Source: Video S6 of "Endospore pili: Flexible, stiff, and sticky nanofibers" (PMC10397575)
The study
The authors use optical tweezers, video and electron microscopy to study the thin surface fibres (endospore appendages, Enas) of Bacillus paranthracis NVH 0075/95 spores. There are two fibre types: S-Enas, normally micrometres long, and shorter L-Enas, hundreds of nanometres long. Strains with different sets of fibres are compared.

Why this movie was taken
It shows the S++ L+ strain (lab name 1487), which makes more and longer S-Enas from a low copy plasmid and also has L-Enas. The caption says extra long S- and L-Enas; the methods mention extra length only for S-Enas. Spores are in water at a glass coverslip, in bright field, with no fluorescent marker, in a single panel. The microscope used a 60x water immersion objective. A focused 1064 nm laser can hold a spore while it is moved relative to the sample; no label marks the trap or a trapped spore. The frames shown have no clock or scale bar; frame interval and scale are not stated.

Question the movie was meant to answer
How do spores of this strain behave near the glass and in relation to one another, including when a spore is manipulated with the tweezers?

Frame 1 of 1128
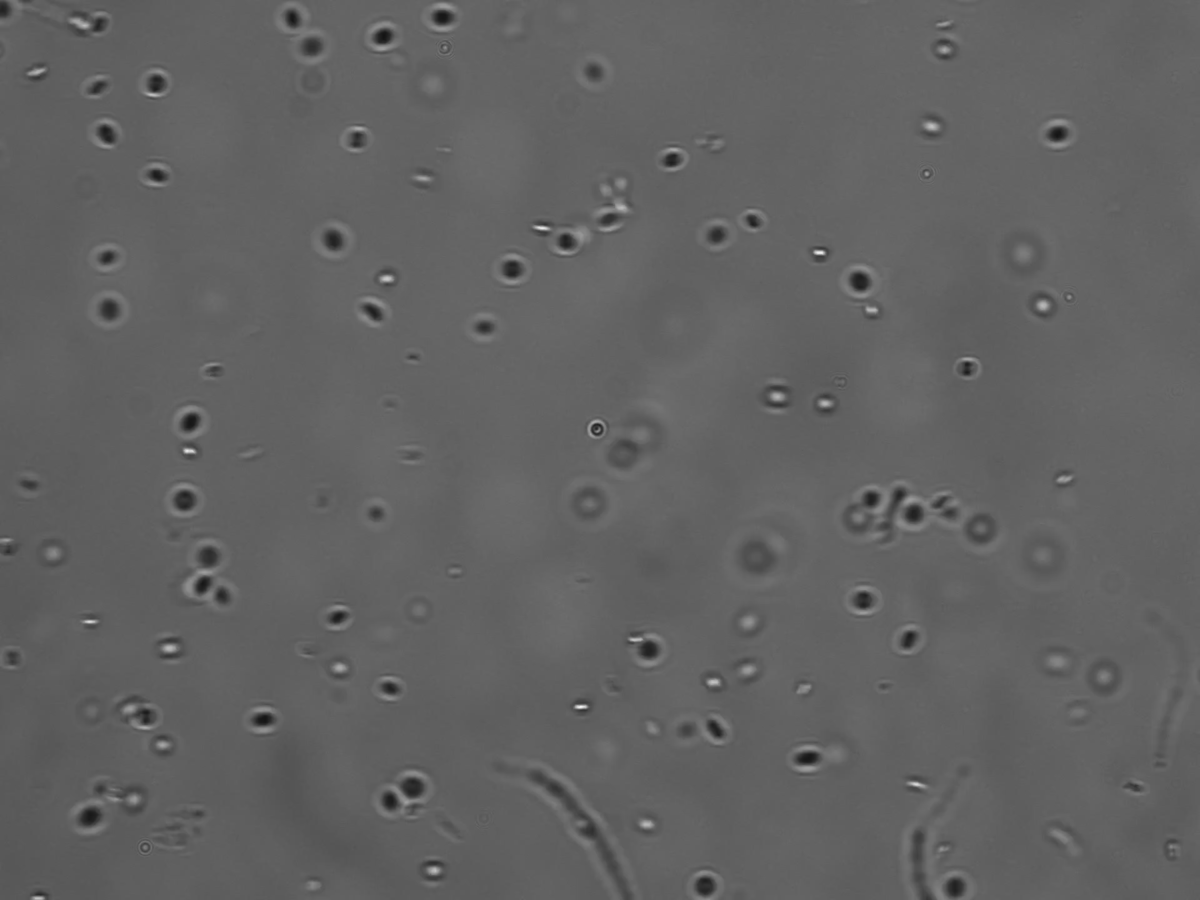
These are dormant *Bacillus paranthracis* endospores, each a dehydrated core wrapped in cortex, coat and a loose outer exosporium. Protein fibres, the Enas, project from the surface. Earlier structural work showed that S-Enas are built from Ena1A and Ena1B subunits cross-linked by disulfides, which makes them chemically very tough yet flexible, and that both fibre types end in thin ruffles (PMC8619143). Spores lack flagella and active metabolism, so any movement here should come from Brownian motion, flow, settling, stage movement or the laser. Enas are about ten nanometres wide, too thin for bright field, so their presence must be inferred from spores that keep a distance, move together or stay tethered.

The spores are mostly scattered singly, with a few pairs and loose groups. They lie at several depths: their dense, refractile bodies look dark, bright or ringed depending on focus, so these differences do not indicate germination. Gaps between grouped spores could be spanned by extra-long S-Enas, but chance proximity is equally possible in one frame. The long curved filaments are far too thick to be Enas and are probably vegetative chains or their remains. The test is whether neighbours follow when a spore is pulled; a single frame cannot show which spore, if any, is trapped.

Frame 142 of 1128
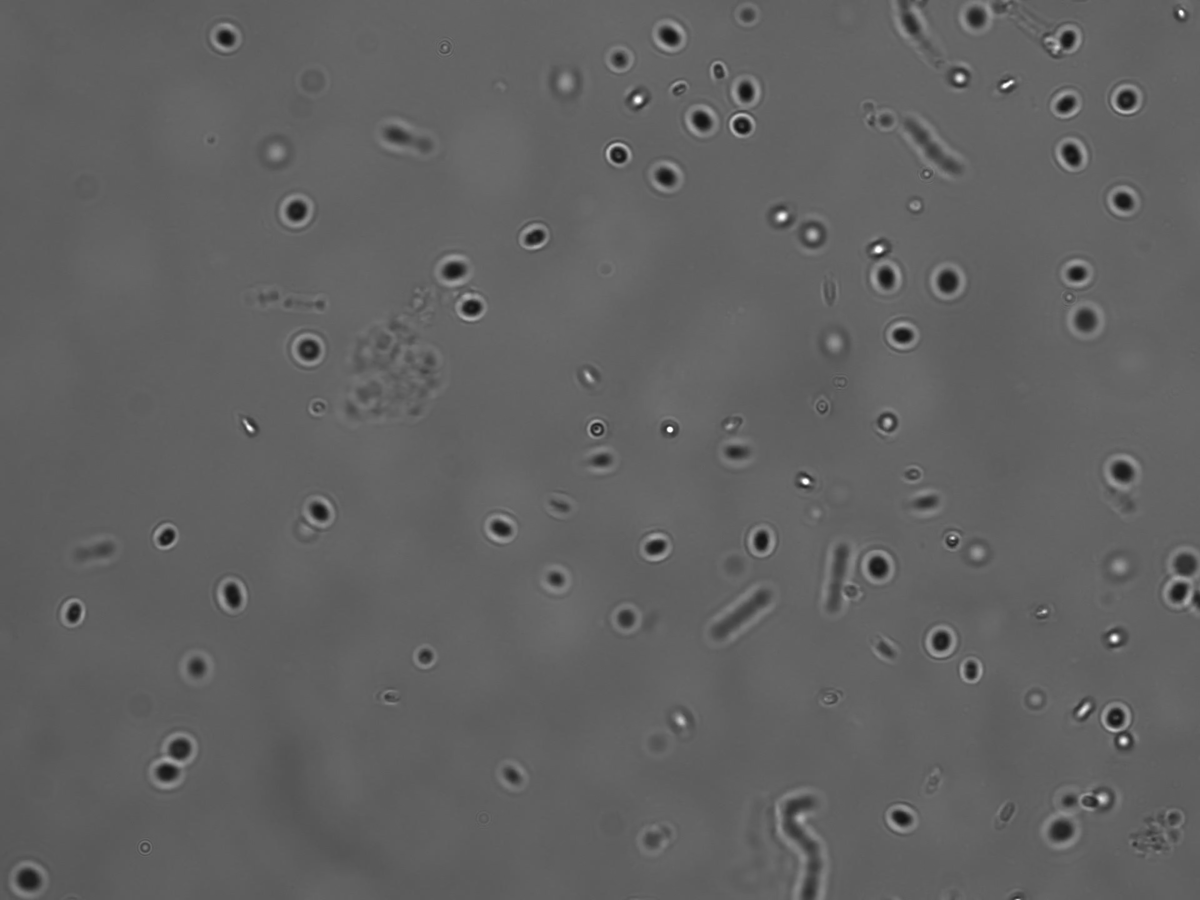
A laser-held spore fishes three neighbours out of the passing suspension. The held spore is a small ringed body that was already in place in frame 1 and does not move while free spores and rods sweep past in one direction; its compact ring fits an elongated spore standing along the laser axis. While the drift is still fast (about frames 27 to 45), three small bodies passing close by slow down, come into line with the drift and stop downstream of the held spore, about three, six and nine spore lengths away. The sample then pauses (about frames 65 to 88) and resumes at a much lower speed, and all three stay.

Spores this far out of contact should be carried past, so this is good evidence for tethering, and the reach is plausible for extra-long S-Enas acting singly or in series. The nearest gap shortens by about a tenth when the drift stops and lengthens again when it resumes, as expected of a tether that drag pulls taut and that slackens or bends without it.

Capture is selective. One large dark spore lags briefly on the same side and then breaks away, and others pass close to the trap without being retained.

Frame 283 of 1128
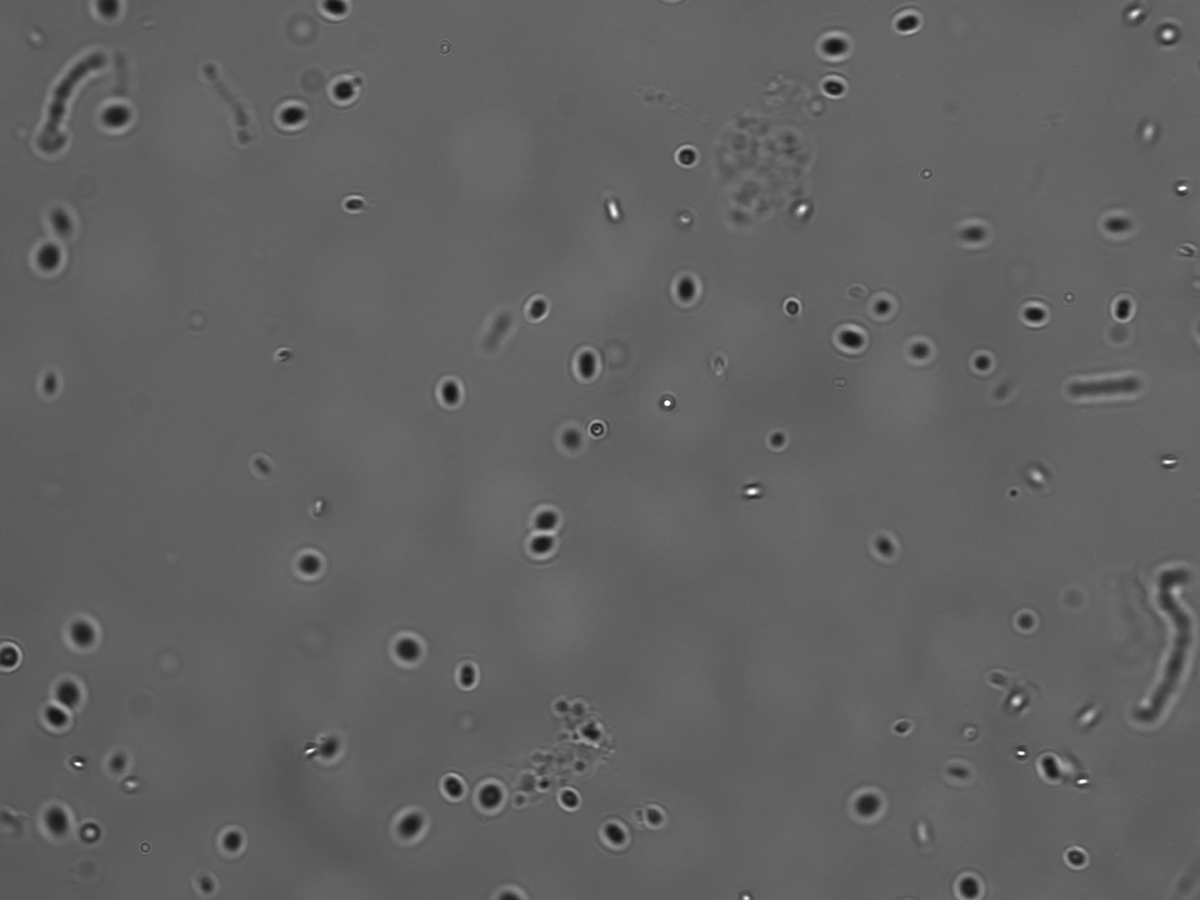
The held spore tows its string of companions round a corner, and this makes tethering much more convincing. Free spores and rods first stream past in the original direction, pause, turn by about a right angle (frames 217 to 238), pause again, and resume the first course from about frame 267. The ringed held spore does not shift. Its nearest companion, a compact bright spore, swings through most of a right angle at about three spore lengths from the trap, waits there while the sample is still, and starts to swing back when the first drift resumes.

The second companion swings with it at about six spore lengths, and the third is still about nine away at the end. Depth-dependent flow would not keep such distances through a change of direction, whereas a flexible tether pulled taut by drag would. The nearest gap again shortens by roughly a tenth in each pause. These gaps exceed the usual reach of L-Enas, so extra-long S-Enas are the likelier link. Whether the bodies are joined in series or each to the held spore is unclear. Nearby untethered spores pass by without being captured.

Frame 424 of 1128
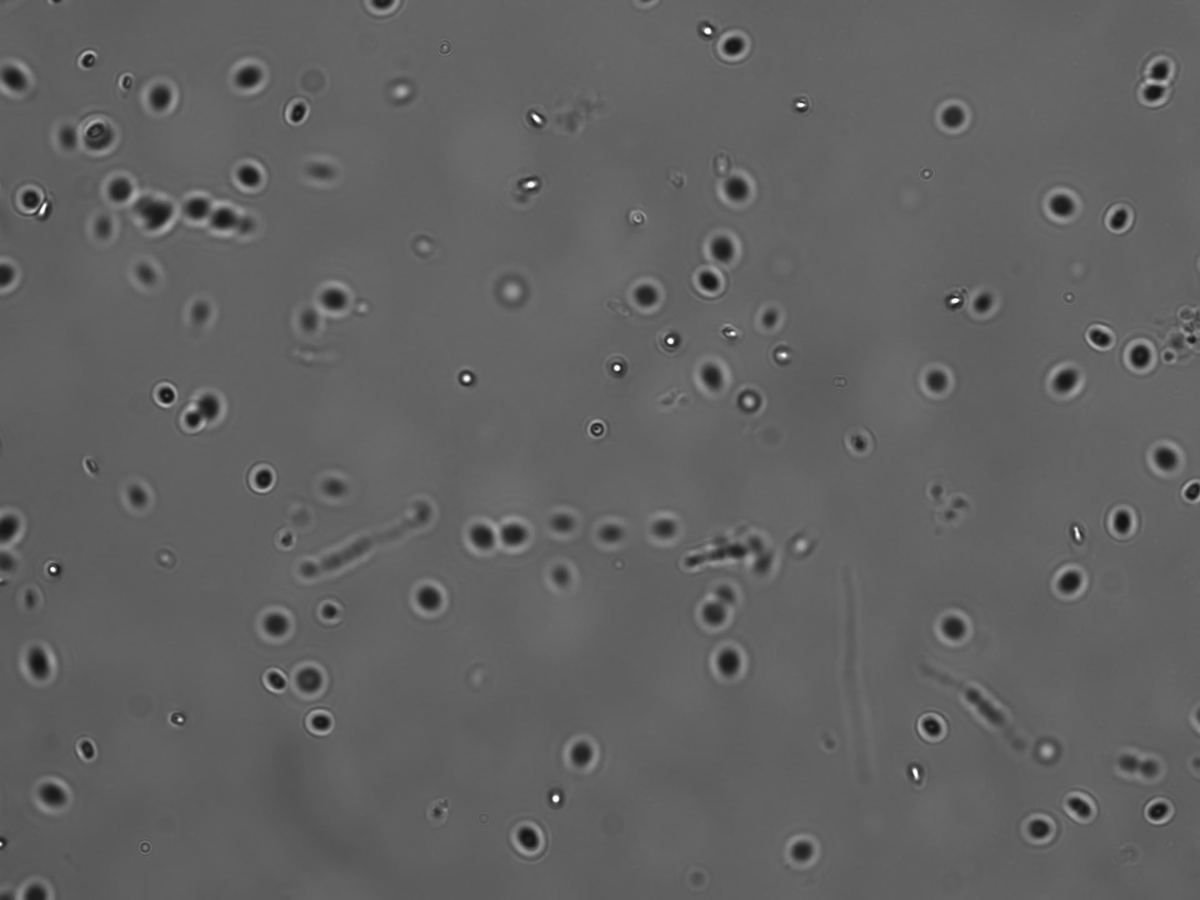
The trapped spore drags a three-member string, which reorients like a flexible leash. As the original drift continues, all three companions line up downstream at about three, six and nine spore lengths. The drift stops near frame 365, and a fast right-angle displacement follows (about frames 379 to 408). The string swings with it: the nearest companion keeps its gap, and the second and third pivot through a wide arc with their distances from the trap almost unchanged. When the drift dies away, the nearest gap shortens by about 15 percent, so drag had been holding the tether taut.

Free spores at different focus move almost equally, which weakens depth-dependent flow as an alternative. After the turn, several compact, bright-centred bodies form a loose arc near the trap. One lagged the free spores by about a third on the way in, but new attachments cannot yet be claimed.

The pause also shows which spores the glass holds. Among dark spores here, roughly two in five, including loose rows and clusters, show no measurable Brownian jitter, while the rest jiggle freely. The still ones are probably stuck to the glass, so their unchanged spacing says nothing about Ena links between them.

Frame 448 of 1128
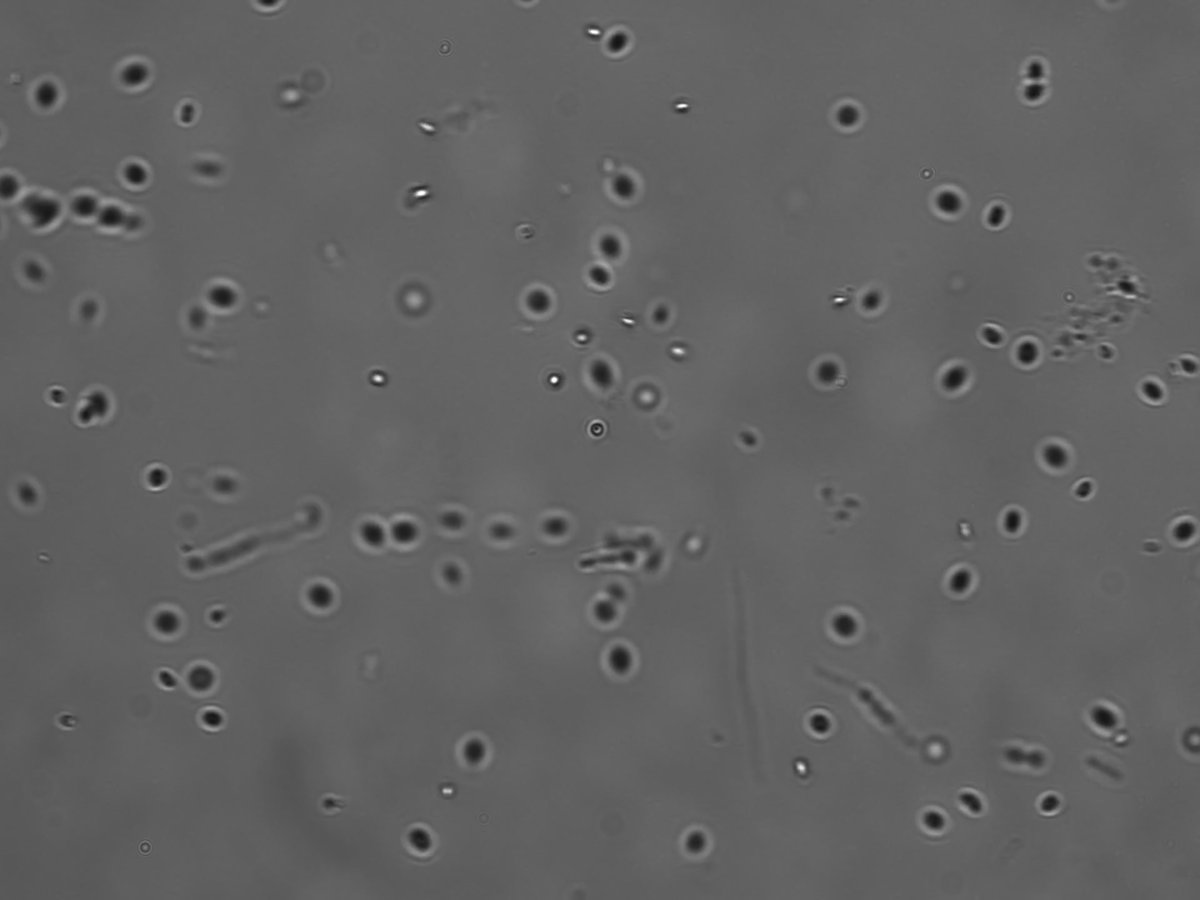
The trapped spore still holds its nearest companion, which responds to a reversed pull as a leash would. The free spores barely move at first, then sweep past quickly, roughly at a right angle to the companion's earlier trailing direction. The held spore stays put. Its companion first goes with the flow, then falls behind, covering about two-thirds of the free spores' displacement. It swings part-way around the held spore while their gap stays near two and a half spore lengths, slightly slack after the pause, as expected of a tether that pivots easily but limits how far the companion can go, plausibly an S-Ena with a flexible attachment.

Other bodies in the loose arc lag less with distance from the companion. They could be linked in series, with drag still taking up slack, but no link is visible. Another compact body on the far side of the trap also lags slightly, so a small lag alone does not prove tethering; flow variation remains possible.

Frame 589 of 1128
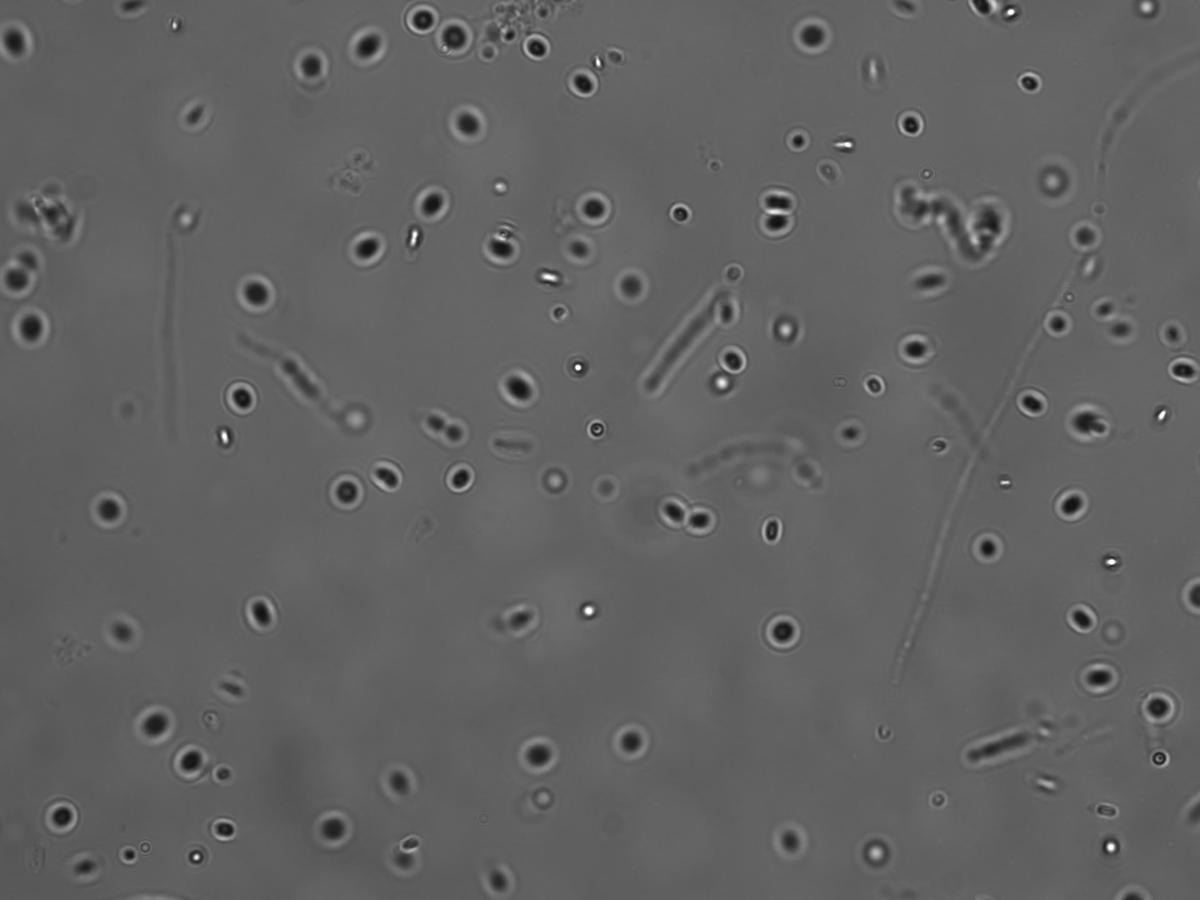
The trapped spore keeps its nearest companion through a long pull and another right-angle turn, and gains a further member for its string. The free spores first sweep past quickly, then more slowly on the same course, stop, turn sharply (about frames 535 to 555) and stop again. The ringed held spore does not move. The bright companion swings into line downstream, stays about three spore lengths away, follows the turn, and is pulled slightly farther at the fastest drift before its gap shortens by about a fifth in the pause. Drag therefore stretches or straightens the link a little, and the link recovers.

One body from the earlier loose arc now proves to be caught. It lags increasingly behind the free spores, stops about eight spore lengths downstream by roughly frame 490 and holds there while free spores move on; the other arc members drift away. At the end the bright companion, a small ringed body and this elongated one lie nearly on one line, about three, five and seven spore lengths from the trap, as a string of S-Ena-linked bodies would.

Elsewhere, spores, rods and the long filament move with the sample almost in unison, and spores beside the filament show no sign of pulling on it.

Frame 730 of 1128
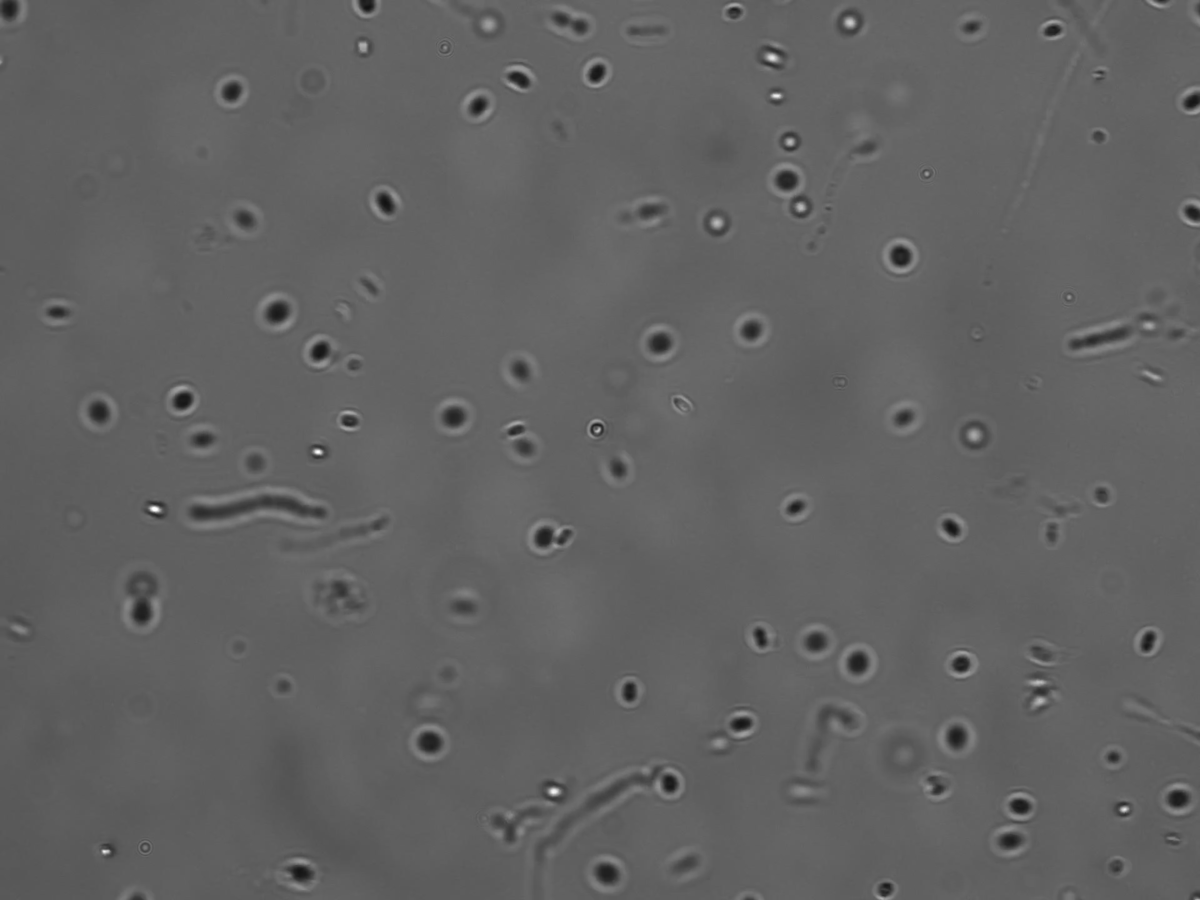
The trapped spore loses its whole string here, as a collision at the trap coincides with strong drag. A slow drift first swings the string round the held spore, and in the next pause the tip of a passing filament comes to lie at the trap. When a fast right-angle run starts, a pair of dark spores is carried straight into the trap (about frame 665). Until then the nearest companion had been held at about three spore lengths; afterwards its gap grows steadily, and string, filament and both dark spores leave together.

Drag may have pulled an S-Ena contact off the held spore, or the colliding pair may have knocked it loose. One of the departing bodies leaves the trap strongly out of focus, as a spore pushed along the beam would, so an exchange of the held spore itself is also possible. Links within the string appear to survive, since its members keep their arrangement.

Another small, elongated dark spore drifting in from the side is then caught. From about frame 680 it stays three to four spore lengths from the trap and swings around it when the drift turns again, at nearly constant distance. A fainter speck follows farther out on the same side.

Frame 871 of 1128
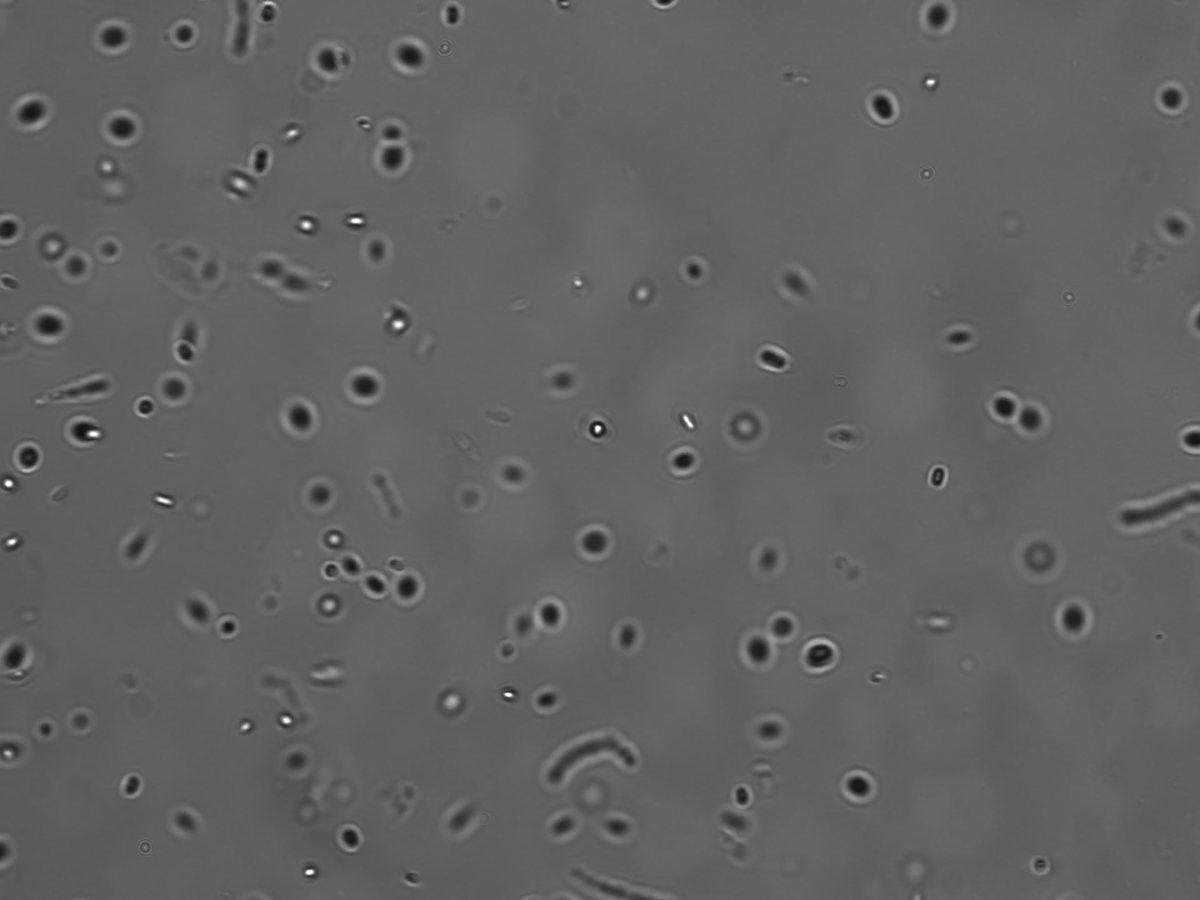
The held spore keeps its new companion through a long, sustained pull, which makes the tether convincing. Free spores and rods stream past in one direction, stop for a while (about frames 740 to 767) and then run again at high speed, covering about ten times the pair's separation. The companion swings slightly into line with the drift and stays nearly four spore lengths downstream. A tiny fainter body keeps its place farther out, at about six.

The gap shortens by about a tenth in the pause and returns under drag, then hardly changes, as expected of a link that is pulled straight and then resists further extension, plausibly an S-Ena.

The laser also takes in a free spore for a time. A dark spore reaches the held one just before the pause and merges with it, but when drift resumes and another spore hits the trap (about frame 779), one leaves again without joining the string. Entering the trap is thus not the same as being tethered.

Most passing spores are not retained, even close to the trap. A bright body that travelled at the thick rod's end falls steadily behind it, arguing against firm binding to the rod.

